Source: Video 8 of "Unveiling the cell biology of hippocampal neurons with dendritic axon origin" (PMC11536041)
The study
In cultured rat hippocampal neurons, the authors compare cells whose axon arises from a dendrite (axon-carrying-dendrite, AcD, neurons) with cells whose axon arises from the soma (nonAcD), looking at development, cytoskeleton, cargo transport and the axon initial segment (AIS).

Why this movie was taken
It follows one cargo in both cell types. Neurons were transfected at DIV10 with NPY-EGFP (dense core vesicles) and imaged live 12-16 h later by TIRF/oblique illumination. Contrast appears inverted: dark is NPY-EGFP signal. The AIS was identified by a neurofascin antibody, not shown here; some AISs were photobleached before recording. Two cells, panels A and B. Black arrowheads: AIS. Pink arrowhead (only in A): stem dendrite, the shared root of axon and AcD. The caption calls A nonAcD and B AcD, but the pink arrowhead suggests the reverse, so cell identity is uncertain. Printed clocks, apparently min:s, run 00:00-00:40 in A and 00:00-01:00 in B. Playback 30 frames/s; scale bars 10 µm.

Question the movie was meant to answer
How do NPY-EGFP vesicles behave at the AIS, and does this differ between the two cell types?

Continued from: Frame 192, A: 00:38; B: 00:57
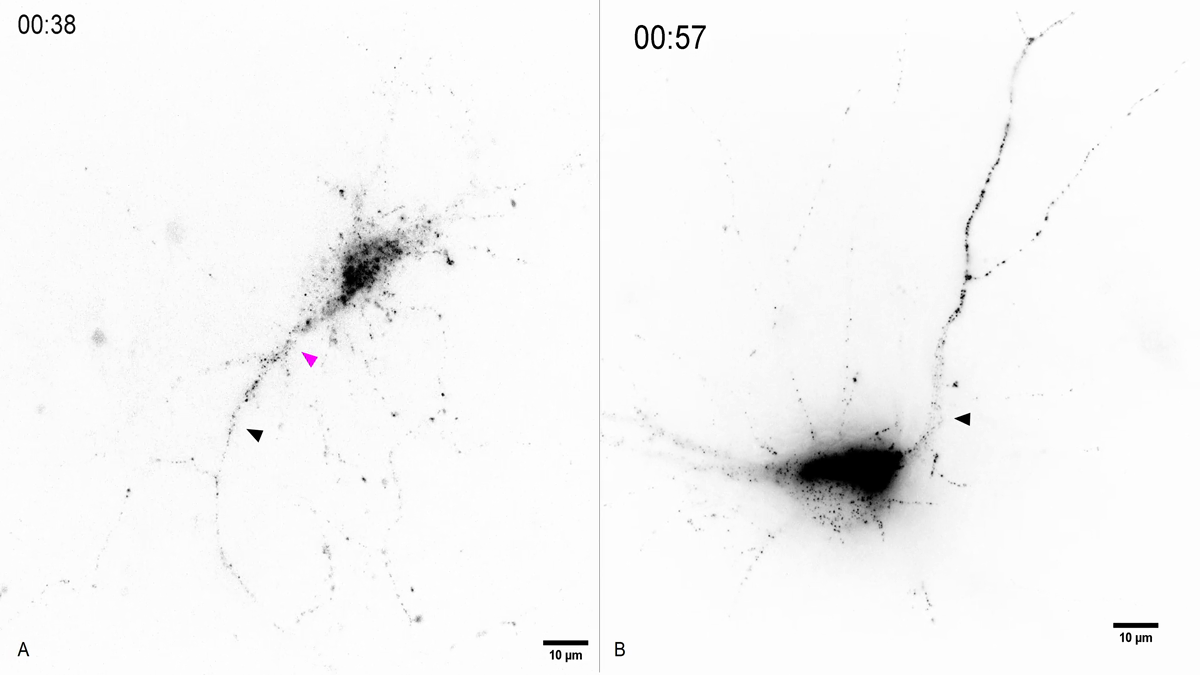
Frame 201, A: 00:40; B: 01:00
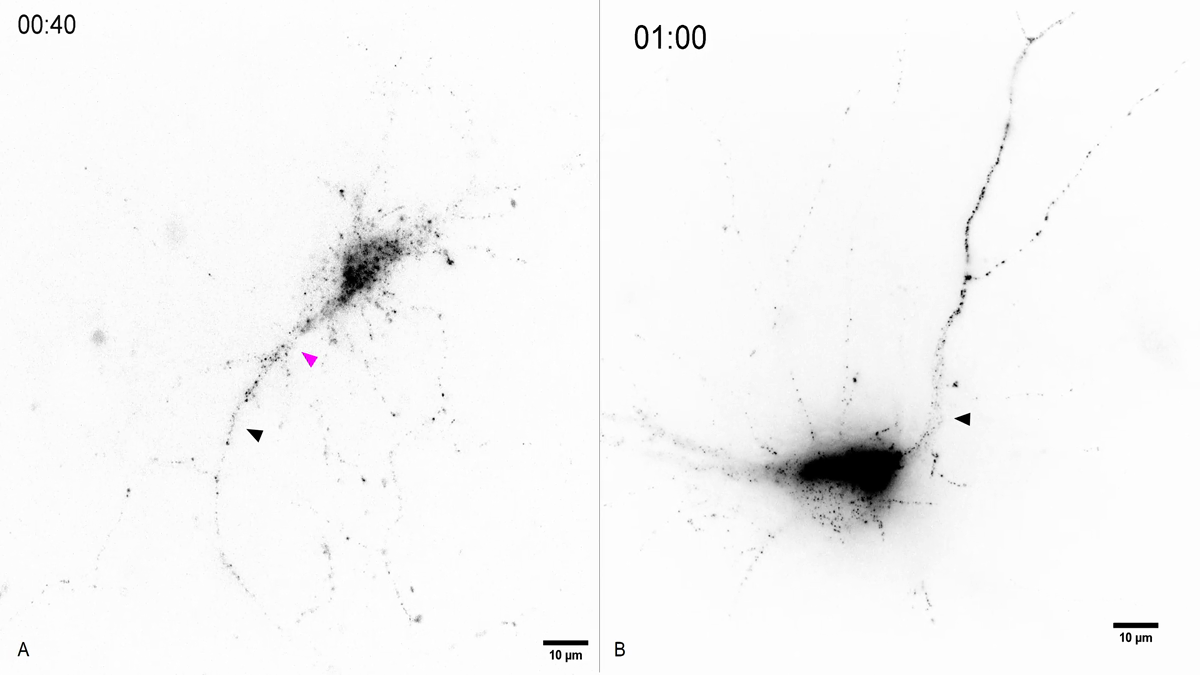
In A, the second dense core vesicle moves on outward through the AIS, adding about 3 µm at roughly 1.5 µm/s by 40 s. It is the distinct punctum now lying several micrometres beyond the arrowhead, so this is advance rather than return. A third vesicle has come down the axon root to about 2 µm short of the parked group. The group and the branching region stay occupied, so supply from the stem dendrite is not exhausted.

In B, the vesicle that paused beyond the arrowhead starts again and moves nearly 4 µm outward, so this AIS too is still passing cargo at 60 s.

Overall, A shows an AIS that single vesicles cross outward at 1-1.5 µm/s, with brief slowing near its start and a parked group beside their route. B shows vesicles entering the AIS from both soma and axon, moving more slowly and often stopping. With one cell each, uncertain identity and possible prior bleaching, these frames do not establish a difference due to axon origin.

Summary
Neurons package NPY into dense core vesicles in the soma; from other work, kinesins and dynein then circulate them along microtubules (PMC12772503). In A, single vesicles cross the AIS. One ran through the stem dendrite at about 2.6 µm/s, reached a parked group just upstream at 9 s, and probably the same one left at 12.5 s. It nearly stopped at 16-17 s, passed the arrowhead at 18 s and the first axon branch at 27 s. A second paused in the axon root, ran past the group without stopping at 32-33 s and passed the arrowhead at 37 s. Panel A continues alone to 59 s: the second vesicle went on into the axon, a third entered the AIS and stopped near the arrowhead from about 50 s, and several vesicles returned from the axon.

In B, vesicles entered the AIS from the soma and, at 23-40 s, from the axon. They moved slowly, with stops of several seconds to tens of seconds. The axon beyond mixed held vesicles with others moving mainly toward the soma; its pattern was largely changed after a minute except at its most fixed sites.

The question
Largely answered for behaviour. NPY-EGFP vesicles enter and move within the AIS of both cells, one at a time and in both directions. In A, two bright vesicles crossed outward, averaging about 1.2 µm/s over 17 µm for the first, with slowing near the AIS start. Outward motion predominated in the AIS over the whole recording, but faint vesicles also returned. In B, outward and inward motion were about balanced; the clearest outward vesicle averaged about 0.8 µm/s over 15 µm before halting, and no bright vesicle was followed through the whole AIS. Whether cell types differ is not answered: there is one cell each, and the AIS limits are not shown. The caption conflicts with the pink arrowhead, although companion movies of this study place the AcD cell in panel A. B's AIS puncta became slightly more numerous while its axon dimmed by about 15%, which fits refilling of a previously bleached AIS, so B's faintness need not mean exclusion.

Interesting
1. In A, a compact group just upstream of the AIS keeps its core for 59 s while travelling vesicles come and go. One seemed to halt there for about 3 s and another ran straight past. This could be an anchoring site that holds some vesicles rather than a compulsory checkpoint. Confidence is high for the group, low for the mechanism. Actin and AIS labels with mild actin disruption would test it.

2. In B, a strong spot persists at the axon's first branch point from 0 to 60 s, whereas A's leading vesicle passed its branch point without stopping. Branches may capture some vesicles for local release or sorting, or microtubule ends there may stall them. Confidence is high for persistence, low for the cause; the spot is too strong in the display to show small exchanges. Microtubule labelling, photoactivation and many branch points would help.

3. In B, the most distal visible stretch of the main axon loses more than half its signal, while the nearer axon and side branch lose about 17%, as expected from bleaching. Vesicles moving toward the soma may be leaving that stretch faster than they are replaced. In other neurons, these vesicles circulate and reverse in the proximal axon (PMC12772503), so B's return into the AIS could be part of such a loop. Confidence is moderate for the loss, low for the cause, because local focus could contribute. Photoactivating distal vesicles and following them through the AIS, with a volume marker, would test it.

